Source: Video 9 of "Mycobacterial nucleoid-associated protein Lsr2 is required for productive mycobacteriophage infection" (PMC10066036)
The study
The authors use live-cell fluorescence microscopy to follow phage infection in single M. smegmatis cells, and test what the host nucleoid-associated protein Lsr2 does in it.

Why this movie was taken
It is the lsr2-deletion (Δlsr2) half of a pair; Video 8 shows wild-type cells. Cells in a CellASIC microfluidic chamber, under flowing medium, receive a short pulse of concentrated phage (10^7 p.f.u. per ml, multiplicity of infection about 10). The phage is Fionnbharth-MalO, a lytic derivative carrying seven MalO operator sites. Green: MalI-mNeonGreen made by the bacteria, which binds MalO sites and so marks phage DNA; unbound protein is diffuse in the cytoplasm, and most uninfected cells also have at least one bright spot near a pole, probably aggregated protein. Red: SYTOX Orange-stained phage particles. Grey: phase contrast. Single panel, 100x objective. Printed clock (read as h:min) runs 00:00 to 19:57, about 7 min per frame if evenly spaced. Scale bar 5 µm. The time of the phage pulse on this clock is not stated.

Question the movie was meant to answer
In cells lacking Lsr2, how do the phage DNA signal and the cells themselves behave over time after exposure to phage?

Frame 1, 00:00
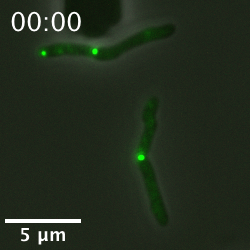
Two rod-shaped *M. smegmatis* cells or freshly divided pairs, each about 9 µm long and lacking Lsr2, are probably still uninfected. Mycobacteria grow by adding wall at their poles, and sister cells often snap into a V at division. The lower rod bends sharply at its middle, so it may be two sisters still joined at their new poles; the upper one, also bent, could be similar. Single Δlsr2 cells average about 3 µm elsewhere (PMC7858621), which also favours pairs.

Lsr2 normally coats and bridges AT-rich DNA, silencing genes and organising the chromosome. Infection begins when a phage adsorbs to the envelope and injects its genome. The incoming MalO sites then gather MalI-mNeonGreen into a focus; in the wild-type companion movies that focus multiplies into many foci along the cell as infection proceeds, before lysis. The experiment asks whether that sequence still proceeds without Lsr2.

For now, MalI-mNeonGreen is mostly diffuse through the cytoplasm, as expected for unbound reporter. Compact bright spots sit at one tip and near the middle of the upper rod, and at the bend of the lower one. These probably are the polar aggregates common in uninfected cells, the mid-length ones marking new poles, although a single frame cannot exclude phage DNA. No SYTOX-stained particle is evident on either cell, so adsorption has not been shown.

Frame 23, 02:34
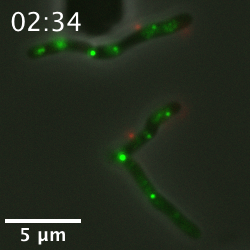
Phages have adsorbed, and the cells under the heaviest attack now probably carry injected phage DNA. SYTOX-stained particles were attached by 00:28, mostly near cell ends. By 00:49 their dye had spread through the left half of the upper rod and the upper sister of the lower pair, stopping near each bend. This supports two pairs of sisters with separate cytoplasms, and suggests dye entering with injected DNA or leaking in. Later fading of the particles could reflect DNA ejection or bleaching.

In these compartments, and in the upper rod's other half, MalI-mNeonGreen has moved from the cytoplasm into several foci and granular patches, as expected if it binds phage genomes. The patches remain small and scattered, so replication is not yet clear.

All the cells still elongate and none has lysed. The lower sister, with only one weak particle seen beside it, stays mostly diffuse and lengthens most, by about half. Its mobile spot could be phage DNA or an aggregate.

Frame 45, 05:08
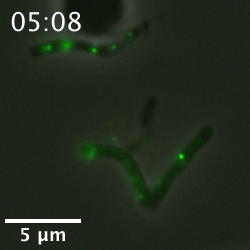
Two of the infected cells have now lysed, so phage can kill cells lacking Lsr2. The right half of the upper rod collapses between 03:16 and 03:23, shrinking to a thin remnant with a few foci as faint MalI-mNeonGreen appears outside it. The upper sister of the lower pair follows between 04:19 and 04:26, leaving a ghost and debris. Each emptying takes no more than one frame, which fits phage lysins breaching the envelope, about three and four hours after particles were first seen attached. Wild-type cells in the companion movie lyse over much the same range, so the first round is not obviously slowed here. New particles are not resolved, so burst size is unknown.

Before lysing, the upper sister's small foci merged into two broader zones with dark cytoplasm between them. The wild-type cells also divide their reporter among several zones before lysis, so this suggests some phage DNA replication. The upper rod's left half keeps its patches but no longer elongates.

The lower sister keeps growing and folds progressively into a V, probably dividing. Its bright spot stays at the pole extending past the old junction, favouring an aggregate. Its daughters remain mostly diffuse, so productive infection is unproven there.

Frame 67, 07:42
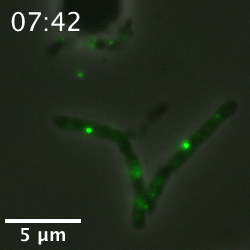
The last clearly infected compartment, the left half of the upper rod, lysed between 05:08 and 05:15, nearly two hours after its sister. It collapsed within one frame to a thin remnant, leaving a MalI-mNeonGreen focus outside, probably debris with bound DNA or aggregate. All three visibly infected Δlsr2 compartments have now died.

The lower sister's daughters keep growing, each lengthening by about half. Their ends at the V now slide past each other, showing that they have separated. The left daughter's outer pole has grown about 2 µm beyond its bright spot, which stayed put, so the spot marks a former pole and still fits an aggregate. The right daughter's spot has brightened since 06:53, which could mean phage DNA, more aggregation or better focus.

Both daughters now carry granular patches near the V. In the right one these lie below a narrowing, possibly a new septum. They may be infected, perhaps by unstained progeny, but the patches fluctuate and growth continues, so this is unproven.

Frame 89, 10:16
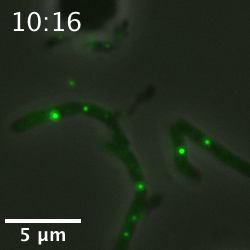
Phage probably claimed one more compartment while its relatives outgrew the loss. The short end of the right daughter, below the narrowing, collapsed to a dark ghost between 08:45 and 08:52. The cell above stayed intact, so a septum had sealed them apart. Granular MalI-mNeonGreen before this abrupt emptying favours infection there, perhaps by progeny from the lyses three to five and a half hours earlier, though no particle was seen.

The surviving part began to fold beside its bright spot by 08:17, was sharply bent by 08:31 and formed a tight V, as sisters do when the outer wall breaks at division. Both arms remain intact.

The left daughter's lineage lengthened by more than half and divided at mid-length; its new ends overlap by 10:16. Its patches near the old V became compact spots while growth continued, so productive infection there now looks less likely. Spots that alternately sharpen and blur probably reflect focus, not bursts of replication. The outer spot, however, seems to have split or shifted poleward by 10:16, so it is not the fixed landmark I suggested.

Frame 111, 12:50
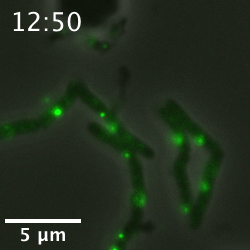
The surviving Δlsr2 cells spend this interval growing and dividing, and none of those in view lyses. The short arm of the right-hand V lengthens from roughly 4 to 7 µm, near the usual *M. smegmatis* doubling rate of about three hours. Its apex ends now lie side by side, so these sisters have separated. The left lineage's overlap lengthens to about 4 µm as their ends extend or are pushed past each other.

Two further folds suggest another division round: one in the outer left cell by 12:01, between its bright spot and the smaller one, and another in the long right arm between 12:22 and 12:50. Septa are not resolved.

MalI-mNeonGreen spots appear or move, including one at the short arm's far tip at 12:50, but none builds into a persistent, expanding zone. Aggregates remain likely, and the broad haloes fit defocus. No stained phage is visible, so flow has perhaps removed most progeny, although silent or stalled infection remains possible.

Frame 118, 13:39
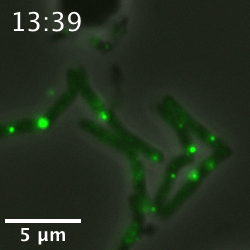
The surviving Δlsr2 lineages have run through another round of division, and no cell in view lyses. The two cells at the outer left fold have separated: their new ends now lie side by side and project roughly 1 µm beyond the earlier apex, as poles do when freed sisters extend past one another. Lower in this lineage, overlapping ends appear from about 13:18, probably another separation. The fold in the long right arm sharpens, and the short arm kinks near its middle from about 13:18, so it is probably dividing too.

Most MalI-mNeonGreen foci break up, move and reappear within minutes, which fits mobile aggregates drifting through focus. The lowest cell of the left lineage behaves differently: from about 13:18 it carries a hazy patch that stays in place beside the old ghost for the rest of the interval. That is a candidate for phage DNA, although a fixed aggregate out of focus could look the same.

The outer-left spot shifts toward a bend in its cell and, even when sharp, looks larger than at 12:50. It could be a growing aggregate or accumulating phage DNA, but its cell remains intact and keeps growing, so productive infection is unproven.

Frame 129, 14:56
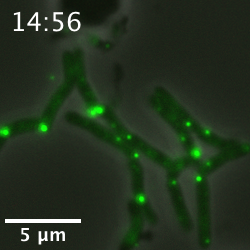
The Δlsr2 survivors keep growing and dividing, and none in view lyses. The freed sister ends at the outer left fold extend alongside each other by about another 1.2 µm. Below them, a cell end lengthens until it meets the kinked short arm from about 14:14.

The outer part of that arm and the end of the long arm swing through several tens of degrees, opening new bends. These are probably further division sites. *M. smegmatis* daughters are known to snap apart in about 10 ms (PMC4999543), so this slower swing, spread over about an hour, more likely reflects growth and pushing by neighbours, perhaps pivoting on joints already formed.

The outer-left MalI-mNeonGreen spot now looks smaller and sits at a sharper bend, which weakens my suggestion that it was accumulating phage DNA. A doublet in the inner left lineage has brightened, as has a spot lower in that lineage; both remain compact, favouring aggregates. The hazy patch in the lowest cell, in contrast, holds its place through the whole interval. Spots that merely leave focus return within a frame or two, so a lasting patch makes phage DNA in that intact cell more likely.

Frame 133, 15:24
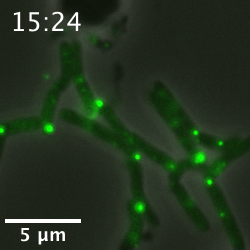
The surviving Δlsr2 cells keep growing and dividing through this half hour, and none in view lyses. At the outer left fold, the freed sister ends advance together by roughly 0.6 µm. The bend below them tightens by about 20°, with its MalI-mNeonGreen spot at the outer corner, suggesting another division site there. The two lower-right cells swing gradually outward by a similar angle, fitting continued pushing and pivoting within the crowded lineage.

The bright doublet in the inner left lineage is the informative change: its spots draw apart to roughly 0.7 µm and now seem to sit on two offset, overlapping cell ends. This suggests that sisters have separated there, with reporter material near both new poles, rather than one cell accumulating phage DNA. One spot blurs while the other stays sharp, and the lower spot turns into a halo and back within minutes, so their changing size is mostly focus. Aggregates remain likeliest, though dormant phage DNA is not excluded.

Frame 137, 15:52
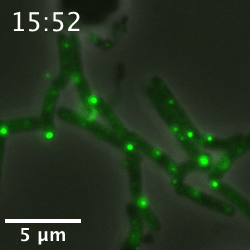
The surviving Δlsr2 lineages keep dividing and spreading, with no lysis in view. At the outer left bend, the MalI-mNeonGreen spot moves steadily outward by about 0.4 µm, until the cell end carrying it projects past its horizontal neighbour. This supports the division site suggested earlier: the sisters have probably separated, leaving reporter material near a new pole. The freed ends above advance by another 0.5 µm or so, and the overlapping ends lower in the inner left lineage slide further apart.

Both lower-right cells swing outward together by about 25–30° over the half hour, continuing the pivoting seen before. Shared pushing by growing relatives fits this better than independent rapid snapping.

One member of the inner left doublet sharpens at 15:38 and is a halo again by 15:45, which is focus rather than replication. Weak foci elsewhere also move or flicker. The patch in the lowest left-lineage cell is the exception: it has now stayed granular for about two and a half hours without coming to a sharp point, so dispersed phage DNA is a better explanation there than a drifting aggregate.

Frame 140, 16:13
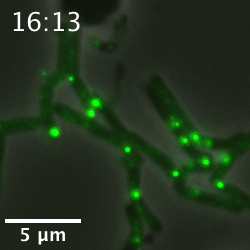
The Δlsr2 survivors go on growing without lysis, and their MalI-mNeonGreen is becoming concentrated in fewer foci in one cell but more in others. At the right end of the long inner cell, three weak foci give way to two by 15:59 and a single bright one by 16:06, which persists at 16:13. Small aggregates may be coalescing near that pole, although focus could contribute.

The paired cells of the right-hand lineage are the ones to watch. Their foci near the junction become more numerous from 15:59 and brighter by 16:06, and the punctate area is now roughly double that at 15:10. Multiplication of foci, with the cell still intact, is how infected wild-type cells look in the companion movie, so newly replicating phage DNA is a serious possibility. Aggregates drifting into focus could still account for some of it.

The outer-left spot moves inward with its cell end by about 0.35 µm, while an inner-left cell end extends to meet that cell. The lower-right cells swing only slightly further outward, consistent with continued crowding.

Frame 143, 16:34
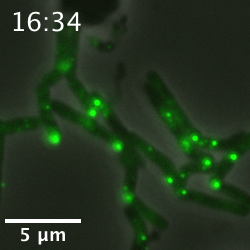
The Δlsr2 survivors keep growing without lysis, but the MalI-mNeonGreen I flagged in the right-hand pair is holding rather than fading. In the upper part it spreads into a hazy patch at 16:20–16:27 and then shows one sharp focus within residual haze at 16:34; near the junction several foci and granular signal persist. Total signal there stays well above its 15:10 level through the interval. That fits phage DNA dispersed in several places better than a passing aggregate.

A second candidate appears at 16:27–16:34, when a small granular streak extends from the inner left doublet along the neighbouring cell body.

Several compact foci jump along otherwise intact cells: one in the inner left lineage by about 0.8 µm before 16:20, and a small one in the lower-right cell by about 0.9 µm between 16:20 and 16:27. Mobile aggregates explain these best.

The long inner cell's spotted end now lies beside the bent neighbour instead of meeting it, suggesting that the two ends have separated or been pushed apart. The outer-left end moves outward again by about 0.4 µm, and the joint at the bottom of the inner left lineage bends more sharply between 16:27 and 16:34, which could follow division, or buckling under growth pressure.

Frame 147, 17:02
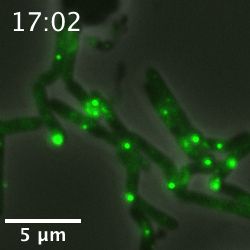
The Δlsr2 survivors keep elongating and none lyses, but phage DNA is probably building up in several of them. Beside the inner left doublet, MalI-mNeonGreen forms a beaded streak along the cell by 16:41 that persists to 17:02, when granular signal also surrounds the doublet itself. Twenty minutes of stable beads next to sharp spots is hard to explain by focus and resembles the multiplying foci of infected wild-type cells. The right-hand pair keeps its granular signal, and the lowest left-lineage cell keeps its patch, now with a compact focus in it.

The free cell end at the bottom of the inner left lineage advances by about 0.6 µm, the top of the right-hand pair advances slightly, and the lower-right cell's far end passes out of view, all probably through polar growth and pushing by relatives. The spotted end of the long inner cell slides a similar distance under its neighbour, mostly after 16:55. Because its focus probably travels with that end, this supports the separation suggested earlier.

Near the lower-right joint, one focus spreads into a ring-like haze from 16:48 while a small focus in the adjoining cell moves outward and is lost by 17:02. The ring fits an aggregate out of focus better than phage DNA replication.

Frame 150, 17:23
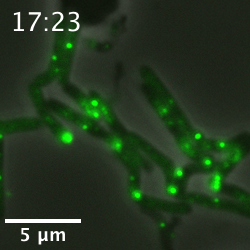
Phage has probably killed another Δlsr2 cell, the first loss in view for more than eight hours. Between 17:16 and 17:23 the lowest cell of the inner left lineage, beside the old ghost, loses its dark body and its granular MalI-mNeonGreen within one frame, leaving a pale outline and a small focus. Its hazy patch had lasted about four hours, so signal of that kind is now best read as phage DNA that stays dispersed for a long time before lysis.

Other cells show the same kind of signal. Around the inner left doublet the granular signal spreads along the cells while the bright core shrinks and the total stays nearly constant, as expected when a fixed pool of reporter moves onto DNA. The right-hand pair also remains granular.

Some changes still fit aggregates moving through focus: the ring-like haze by the lower-right joint is replaced by a compact focus by 17:16, and a hazy patch in the uppermost cells by one at 17:09. A focus in the long inner cell shifts back and forth by about 0.5 µm.

The outer-left end slides about 0.6 µm inward, fastest after 17:16. The free cell end next to the lysed cell swings by about 20°, probably pushed by growing relatives.

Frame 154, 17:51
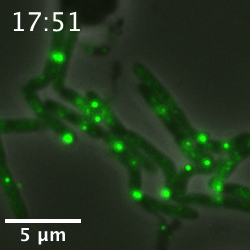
No further Δlsr2 cell lyses in this interval, and crowding is spreading the lineages outward. The right-hand pair's tip and the free end at the bottom of the inner left lineage each advance by about 0.5 µm, while the cell at the far left swings steadily into view, probably pushed by relatives.

MalI-mNeonGreen is now dispersing in one more cell, probably onto phage DNA. Above the lower-right joint, a tight cluster loosens from 17:30 into a granular streak about 2 µm along the cell by 17:51. Its bright core shrinks by about half while the dimmer granular area grows, and the total signal around it changes by less than a tenth. Infected wild-type cells behave the same way: foci multiply and spread without a rise in total fluorescence, because the amount of reporter limits the signal. Break-up of an aggregate cannot be excluded. The granular signal around the inner left doublet also persists and extends further along the cells.

Other foci remain mobile: two near the central junction separate from about 1.2 to 2.3 µm, perhaps carried by different cells. The bright uppermost spot at 17:51 is probably two foci alongside each other in adjacent cells, not new accumulation.

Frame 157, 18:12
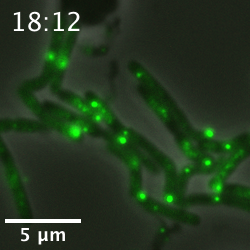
The Δlsr2 survivors keep growing, with no lysis in this interval, and the uppermost MalI-mNeonGreen signal resolves as I suggested: from 17:58 it is two foci in cells lying side by side, drawing about 0.9 µm apart, so nothing had accumulated there. The outer-left cell end continues inward by about 0.65 µm, against its neighbours, while the right-hand pair's tip advances slightly and the bright focus at its junction shifts outward by about 0.5 µm, probably carried by a growing or displaced cell end.

The outer-left focus broadens into a halo as it travels. This might be accumulating phage DNA, but its growing bulk looks diffuse, fitting an aggregate leaving focus as its cell tilts or slides over another. The focus at the bottom of the inner left lineage hazes by 18:05 and is compact again at 18:12, which favours reversible changes there.

The granular signal around the doublet and the streak above the lower-right joint persist as separate beads. Neither brightens clearly, but a limited pool of reporter would not brighten as DNA accumulates. Their persistence and beaded form still fit replicated, dispersed phage DNA.

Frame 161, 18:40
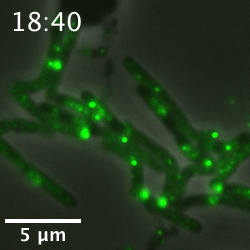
The Δlsr2 survivors keep growing, with no lysis in this interval, and the outer-left focus now argues against phage DNA accumulating there. Its MalI-mNeonGreen halo is broadest at 18:19, then gives way to a compact bright focus by 18:26 as the cell end slides about 0.6 µm inward. Replicated phage DNA should not shrink back within one frame, so an aggregate tilting through focus fits better. The hazy spot midway down the inner left lineage also turns sharp by 18:26, and the far-left cell's spot sharpens and blurs again.

The far-left cell swings about 30° toward the others, almost entirely by 18:26, and then stops, as if displaced by relatives until it reached a new resting position. The outer-left bend and the right-hand pair's tip each advance by about 0.4 µm.

At the bottom of the inner lineages, two foci draw together from about 1.8 to 1.3 µm, probably as adjacent cells shift. The beaded signal around the doublet persists, and the streak above the lower-right joint resolves into more separate foci. Neither has reversed as the aggregates do, so phage DNA is probably present in these still intact cells.

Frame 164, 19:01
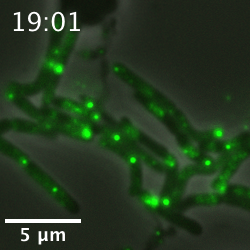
Phage has probably killed another Δlsr2 cell, the second in under two hours. Between 18:54 and 19:01, the cell beside the inner left doublet loses its granular MalI-mNeonGreen and its phase-dark body, leaving a thin remnant, compact spots and a faint haze of reporter outside. Such emptying within one frame resembles the earlier lyses. Its granular signal had been present since about 16:34, more than two hours, which supports reading it as phage DNA spread through the cell without forming one large focus. The doublet's two spots survive the emptying, so they behave like aggregates rather than soluble reporter. Late infection by progeny, perhaps from cells outside the view, or reactivation of a dormant genome could explain the delay.

Similar granular streaks above the lower-right joint and beside the lost cell therefore deserve suspicion. By contrast, the far-left cell's haze becomes two compact foci about 2.7 µm apart, still fitting mobile aggregates. The right-hand pair's tip swings about 0.9 µm toward the lost cell, while the two bottom foci close to about 0.9 µm, probably as neighbours shift.

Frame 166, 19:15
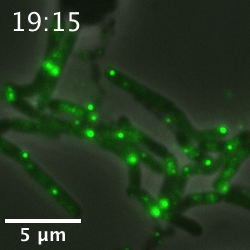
Phage has probably killed two more Δlsr2 cells, both between 19:08 and 19:15. The inner member of the right-hand pair loses its granular MalI-mNeonGreen streak and most of its phase-dark body, leaving a small focus beside a thinner outline. That streak had lasted about three hours. Its neighbour stays intact and its tip shifts inward by about 0.4 µm, perhaps because the collapsing cell no longer props it.

In the overlapping inner left cells the granular haze disappears in the same frame, the dark band they form becomes thinner and a pale strip is left beside it, so one of the overlapped cells probably emptied too. Crowding makes this loss less certain.

Losses only minutes apart are too close for one cell's lysis to have infected the next, since the first round took about three to five hours. They fit a shared infection hours earlier, by progeny or by inherited genomes, though no stained particle can show which.

Granular streaks beside the doublet and above the lower-right joint persist in intact cells, and a new bright focus appeared at the outer-left bend by 19:08. At the bottom, a bright cluster resolves into a compact focus about 0.8 µm from its neighbour, still fitting a mobile aggregate.

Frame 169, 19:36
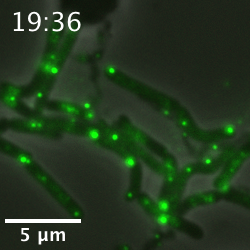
Two more Δlsr2 cells have probably lysed, so several of the late deaths cluster around the right-hand junction. By 19:22 the short cell below the junction has lost its granular MalI-mNeonGreen patch and phase-dark body, leaving a faint outline and a small focus. Between 19:29 and 19:36 the neighbouring cell empties too: its hazy patch and dark body give way to a pale gap with one compact focus. Each collapse takes no more than one frame, as in the earlier lyses. Neighbours dying within 20 minutes cannot have infected one another in that time, because infection to lysis took hours here. They were probably infected together hours ago, by progeny reaching this cluster, or they inherited phage genomes that matured at the same pace.

The surviving right-hand cell stays intact, and its focus at the junction end moves outward by about 0.4 µm, probably as collapsing neighbours free that end.

Granular signal beside the doublet and around the lower-right joint persists in intact cells, which are probably infected. At the outer-left bend, the focus has become a cluster of small foci, another likely infection. The outer-left focus further along broadens into a halo again, but its earlier reversals make defocus as likely as replication.

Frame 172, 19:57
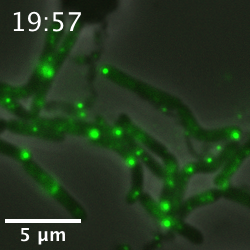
Phage has probably killed another Δlsr2 cell. Between 19:43 and 19:50 the short horizontal cell among the inner left cells loses its granular MalI-mNeonGreen patch and phase-dark body, leaving a pale outline with two compact foci at its end. I had listed granular signal in intact cells there as suspicious, and this loss supports reading such signal as phage DNA.

More cells may be carrying it. The cell at the outer-left bend holds a cluster of several small foci that was a single focus at 19:08, and the streak above the lower-right joint remains beaded. In the lower-left cell, small foci give way to a broad hazy patch by 19:50; that cell's spots have blurred and sharpened before, so defocus is at least as likely. The bright spots in the upper-left pair merge, probably two aggregates lying together.

The long right-hand survivor still appears to grow: its end foci move about 0.8 µm further apart.

Thus phage can kill cells without Lsr2, early and again late, after long apparently uninfected growth. No lysed cell showed one large MalI-mNeonGreen zone first, but neither do wild-type cells in the companion movie, which split their reporter into many foci and several zones. The absence of one large zone is therefore not by itself an effect of losing Lsr2.

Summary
Phage adsorb to the mycobacterial envelope and inject DNA; MalI-mNeonGreen then gathers on its MalO sites, and lysis normally ends the cycle. Without Lsr2, stained particles had attached by 00:28. By 00:49 dye had spread through two compartments, stopping near each bend, and MalI-mNeonGreen went from diffuse to small foci and patches. Three compartments collapsed at 03:16–03:23, 04:19–04:26 and 05:08–05:15, about 3 to 5 hours after adsorption.

The lower sister, with only one weak particle seen beside it, kept growing. Its lineage lost one short compartment at 08:45–08:52, then grew and divided for more than eight hours with no lysis in view. Many bright spots move, blur and sharpen like polar aggregates. Granular signal was different: it lasted from about 13:18 in the lowest cell of the inner left lineage, and from about 16:00–16:40 in the right-hand pair and beside the inner left doublet. The lowest cell emptied at 17:16–17:23, and five more between 18:54 and 19:50, with a probable sixth hidden among overlapping cells at 19:08–19:15. Each emptied within one frame, and most had shown such signal for hours. At 19:57 many relatives were intact.

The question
Cells lacking Lsr2 take up phage, form scattered MalI-mNeonGreen foci and patches, and lyse; one weakly exposed lineage keeps dividing for hours before a late wave of deaths. In Video 8, wild-type cells exposed to the same kind of pulse lyse at 03:37–04:33 on their clock, so the first round is not clearly slower here. Those cells also form many foci that gather into several zones, with flat total fluorescence, so lack of a single large or brightening zone does not show poor replication. The early Δlsr2 cells show fewer and weaker zones, but they also carry fewer particles, so dose could explain that. The movie answers partly. Among the frames above, 00:00 and 12:50 show the start and the surviving lineage, 18:12 the granular signal, and 19:57 the late losses. Aggregates blur the readout, few cells are followed, and progeny are not resolved, so early collapse could reflect envelope damage at high phage dose rather than productive lysis.

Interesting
1. Late deaths cluster in time and among relatives, after hours of growth. Deaths minutes apart are too close for one to cause the next, since infection to lysis took about 3 to 5 hours; a shared source hours earlier is needed. Progeny may have come from cells outside the view, or inherited stalled genomes may have resumed. The clustering is fairly certain, the cause is not. In Video 6, reporter patches in Δlsr2 populations appear and die out by about 22 hours while the wild-type infection spreads widely, so local late infection need not become an epidemic. Flowing phage-neutralising antiserum after the pulse would block spread but not inherited infection.

2. Dye-filled sister compartments behave as separate units: dye stops near the bend, and the upper rod's halves die nearly two hours apart. A sealed septum probably divides them, while genome dose or cell-cycle state may set lysis time. Confidence is moderate. A membrane or septum label, with counts of adsorbed particles per compartment, would test this.

3. Granular signal precedes most late deaths, by about four hours in one cell and two to three in others. Its total brightness barely changes as it spreads, probably because the amount of reporter is limiting, so the number and spacing of foci report phage DNA better than brightness. Confidence is moderate, because stress could also scatter aggregates. Compare phage lacking MalO sites, with z-stacks and an independent phage-DNA label.

